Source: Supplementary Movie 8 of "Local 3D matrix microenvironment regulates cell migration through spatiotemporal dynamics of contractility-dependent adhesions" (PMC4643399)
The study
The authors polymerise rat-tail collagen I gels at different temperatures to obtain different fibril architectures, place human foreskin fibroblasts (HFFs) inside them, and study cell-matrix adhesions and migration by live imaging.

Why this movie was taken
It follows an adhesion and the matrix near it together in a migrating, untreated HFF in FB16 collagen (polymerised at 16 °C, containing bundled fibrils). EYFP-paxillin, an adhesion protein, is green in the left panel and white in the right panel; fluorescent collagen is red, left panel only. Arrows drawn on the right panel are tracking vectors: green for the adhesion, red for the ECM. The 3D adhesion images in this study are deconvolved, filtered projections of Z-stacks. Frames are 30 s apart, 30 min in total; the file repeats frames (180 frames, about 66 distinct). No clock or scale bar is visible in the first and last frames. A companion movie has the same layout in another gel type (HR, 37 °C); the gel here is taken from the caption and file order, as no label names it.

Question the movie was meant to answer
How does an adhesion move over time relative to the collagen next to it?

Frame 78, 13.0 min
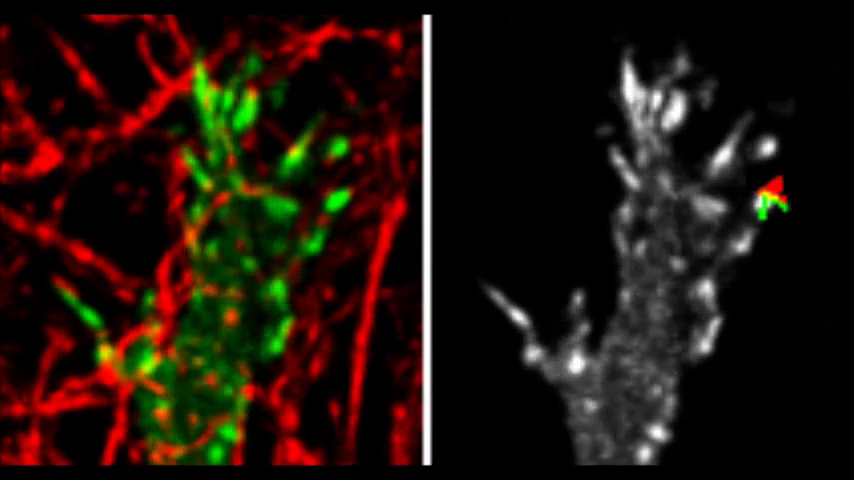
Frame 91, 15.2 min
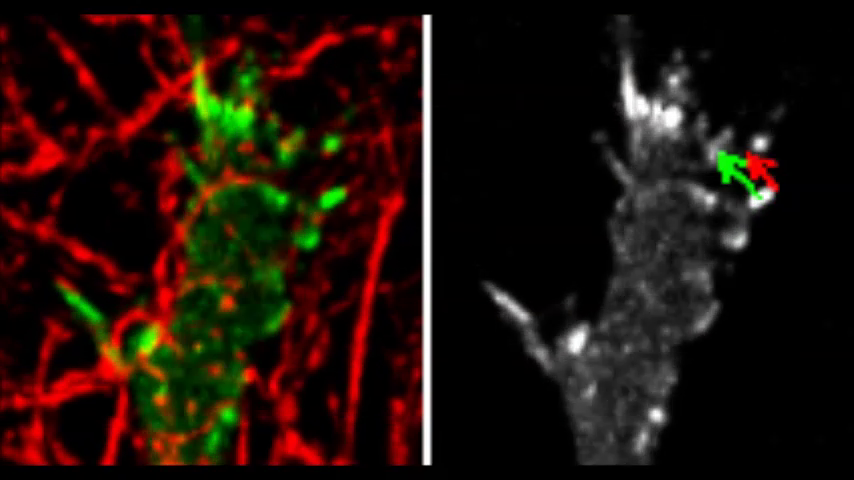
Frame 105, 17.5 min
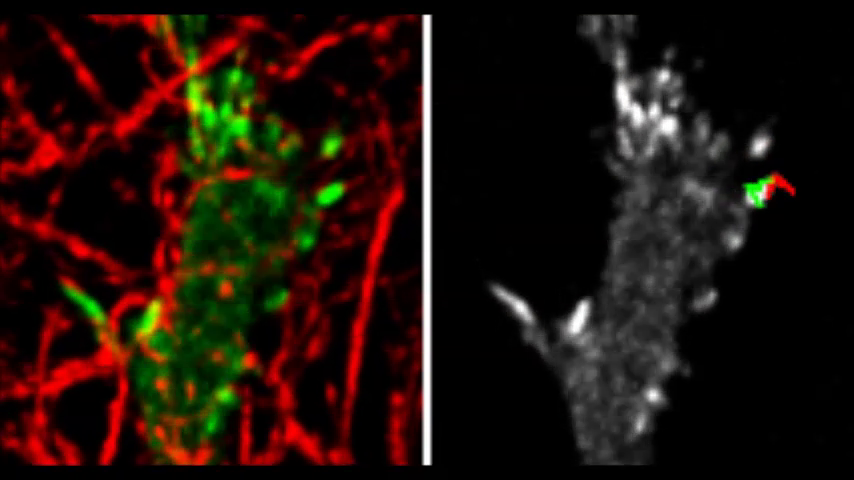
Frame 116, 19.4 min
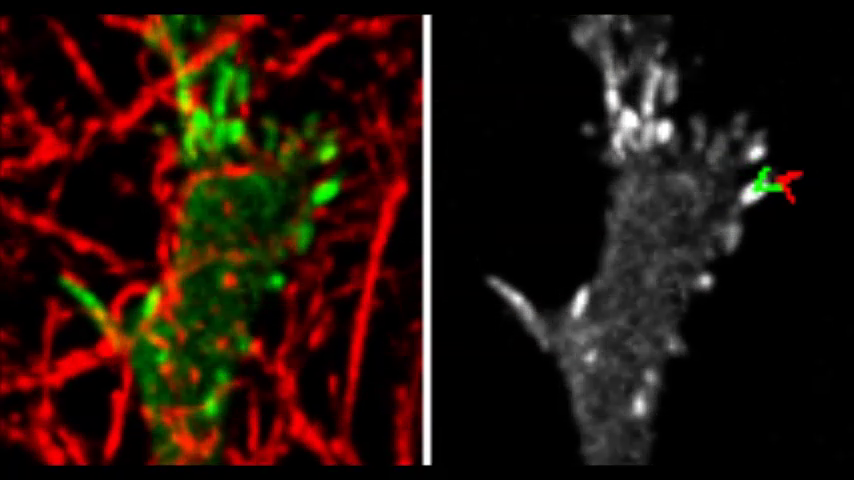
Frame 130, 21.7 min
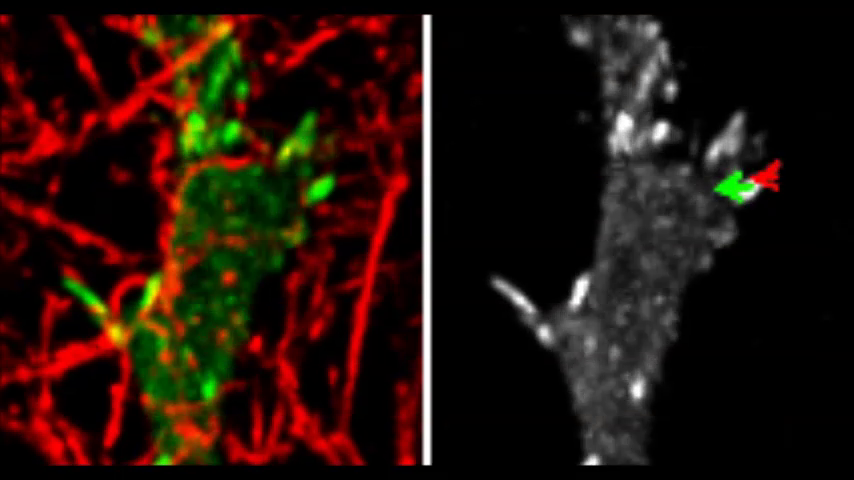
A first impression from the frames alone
A collagen strand between two long-lived adhesions bows into a persistent hook. Seen: until about 10-11 min a nearly straight oblique collagen strand joins the bright collagen node under the outer adhesion to the flank. From about 12-13 min it arches, it is a rounded hook by 15-18 min, and it tightens toward a hairpin by 30 min. The paxillin-rich inner adhesion lies along its cell-side leg and moves forward. The notes record the adhesion being carried with collagen but not this strand's change of shape. Established: thin fibrils resist tension well but buckle under compression. Inference: the cell is shortening the distance between two attached points, or pushing on the strand, so the fibre bows instead of transmitting load. Local buckling would make the matrix soft in one direction and stiff in another around the same cell, and a hook that never straightens may be a lasting remodelling mark.

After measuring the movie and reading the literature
A collagen strand beside a fibroblast becomes a hook
In one crawling fibroblast, a nearly straight collagen strand at its left flank bows into a hook within about six minutes and stays bent for the rest of the movie; whether it was squeezed, towed or only turned into view cannot be told from this flattened view.

Cells in collagen pull on strands, so a strand that bends and stays bent is worth checking. One strand in one cell does this here. At the left flank a nearly straight oblique strand arches from about 12 to 17 min, and then stays a hook to the end. Its length-to-span ratio rises from 1.10+-0.02 to 1.35+-0.06, beyond tracing error. Later narrowing is visible, but the ratio does not resolve it.

The cause is untested. Z-stacks, a myosin test on this strand, and a proper track of the outer adhesion are all missing. My first version said the two adhesions move apart. That was wrong as stated: the inner adhesion moves away from the collagen node (32 to about 70 pixels), but read by eye the two adhesions approach, from about 95 to 64 pixels by frame 131. This favours the first reader's idea of shortening. So does a 10% fall between a bump on the lower strand and the flank bundle as the bend forms. Against it, node-to-flank distance is flat, the bump distance later recovers without the hook opening, and the traced strand lengthens by 10-17% where buckling predicts none. That length test is weak because its ends are not secure landmarks.

Uneven towing is equally likely. A V-shaped segment under the inner adhesion moves forward past the node and meets the arch only later. But the adhesion outruns that segment, their separation growing from 6 to 38 pixels, so it did not simply carry it. Towing and compression could be one event. A strand turning into view, or two strands overlapping, is also open. After 18 min distant collagen moves forward too, so much of the later travel is shared.

One of four other movies opened shows a similar bend. In Movie 4 a strand at the left flank reaches a ratio near 1.4, with contour 81 to 108 then 98 pixels, from single traces with differing endpoints. It starts blurred, which favours movement into focus. Movie 5 shows no new hook by eye; the reticular gel and blebbistatin movies were not testable.

The source passages returned, Supplementary Fig. 5, and Figs 4 and 5 follow other adhesions and do not describe this bending; the remaining figures were not opened. Tumour cells bending collagen fibres is published, as are fibre buckling and lasting remodelling. What is left is a modest new instance, real as a shape change, with its mechanism open.

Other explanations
1) Buckling between attached points (35%). For: bump-flank distance falls about 10% (134 -> 120 px) as the bend forms; end-to-end span falls slightly; by eye the two adhesions approach, about 95 -> 64 px by frame 131. Against: node-flank is flat, inner adhesion and node separate, bump-flank recovers to 131 px without the hook opening, and traced contour is not constant; the contour test is weak because its ends are not secure material points.
2) Projection (25%): a curved strand rotates or moves into the stack, or two strands overlap. For: contour growth; the separate V early; in Movie 4 the strand starts blurred and sharpens. Against: in the main movie the strand is bright and sharp, and the bend grows smoothly.
3) Actin pushing on the concave side, or another cause (5%): untested, no actin label here.
4) Drift, repeated frames or display scaling as the cause of bending: rejected; neighbouring strands keep their shape. Drift does explain much late travel.

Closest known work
Nearest: PMC6814785 (opened by keyword passages): tumour-cell invadopodia bend labelled collagen fibres by actin pushing plus MT1-MMP. Same: a live cell bends individual fibres. Differs: tumour cells on a thin layer; here one fibroblast in a 3D gel with paxillin adhesions nearby.
PMC10709148 (opened): bent and straight fibril segments carry invadosomes and caveolae. Same: fibril bending over time. Differs as above.
PMC11244807 (opened): model of fibre buckling near contracting cells, citing single-fibril buckling experiments. Same: the first reader's mechanism. Differs: a model.
PMC6472805 (opened): irreversible collagen remodelling within minutes. Differs: displacement and density, not one strand's shape.
PMC5635002 (search abstract only): irreversible remodelling by traction.
Left as new: only this instance, one strand at a fibroblast flank in 3D, with a second look-alike in Movie 4.

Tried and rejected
Withdrawn from my first version: that the two adhesions move apart. I had measured the inner adhesion against the collagen node; by eye the adhesions approach. Also weakened: contour growth as a refutation of buckling, since neither end is secure. Constant contour was not found. Late tightening by the ratio: unresolved. Movie 4 was traced once per frame with hand endpoints that differ between frames: contour 81 -> 108 -> 98 px, chord 75 -> 69 px, ratio 1.07 -> about 1.4, no error estimate. Tracks use updating templates and can slip, including the flank late on. Drift as the cause of the bend: rejected. Title search for fibrin microbuckling: nothing relevant. Myosin dependence: not testable in Movie 9, 5-min frames and unresolved strands.

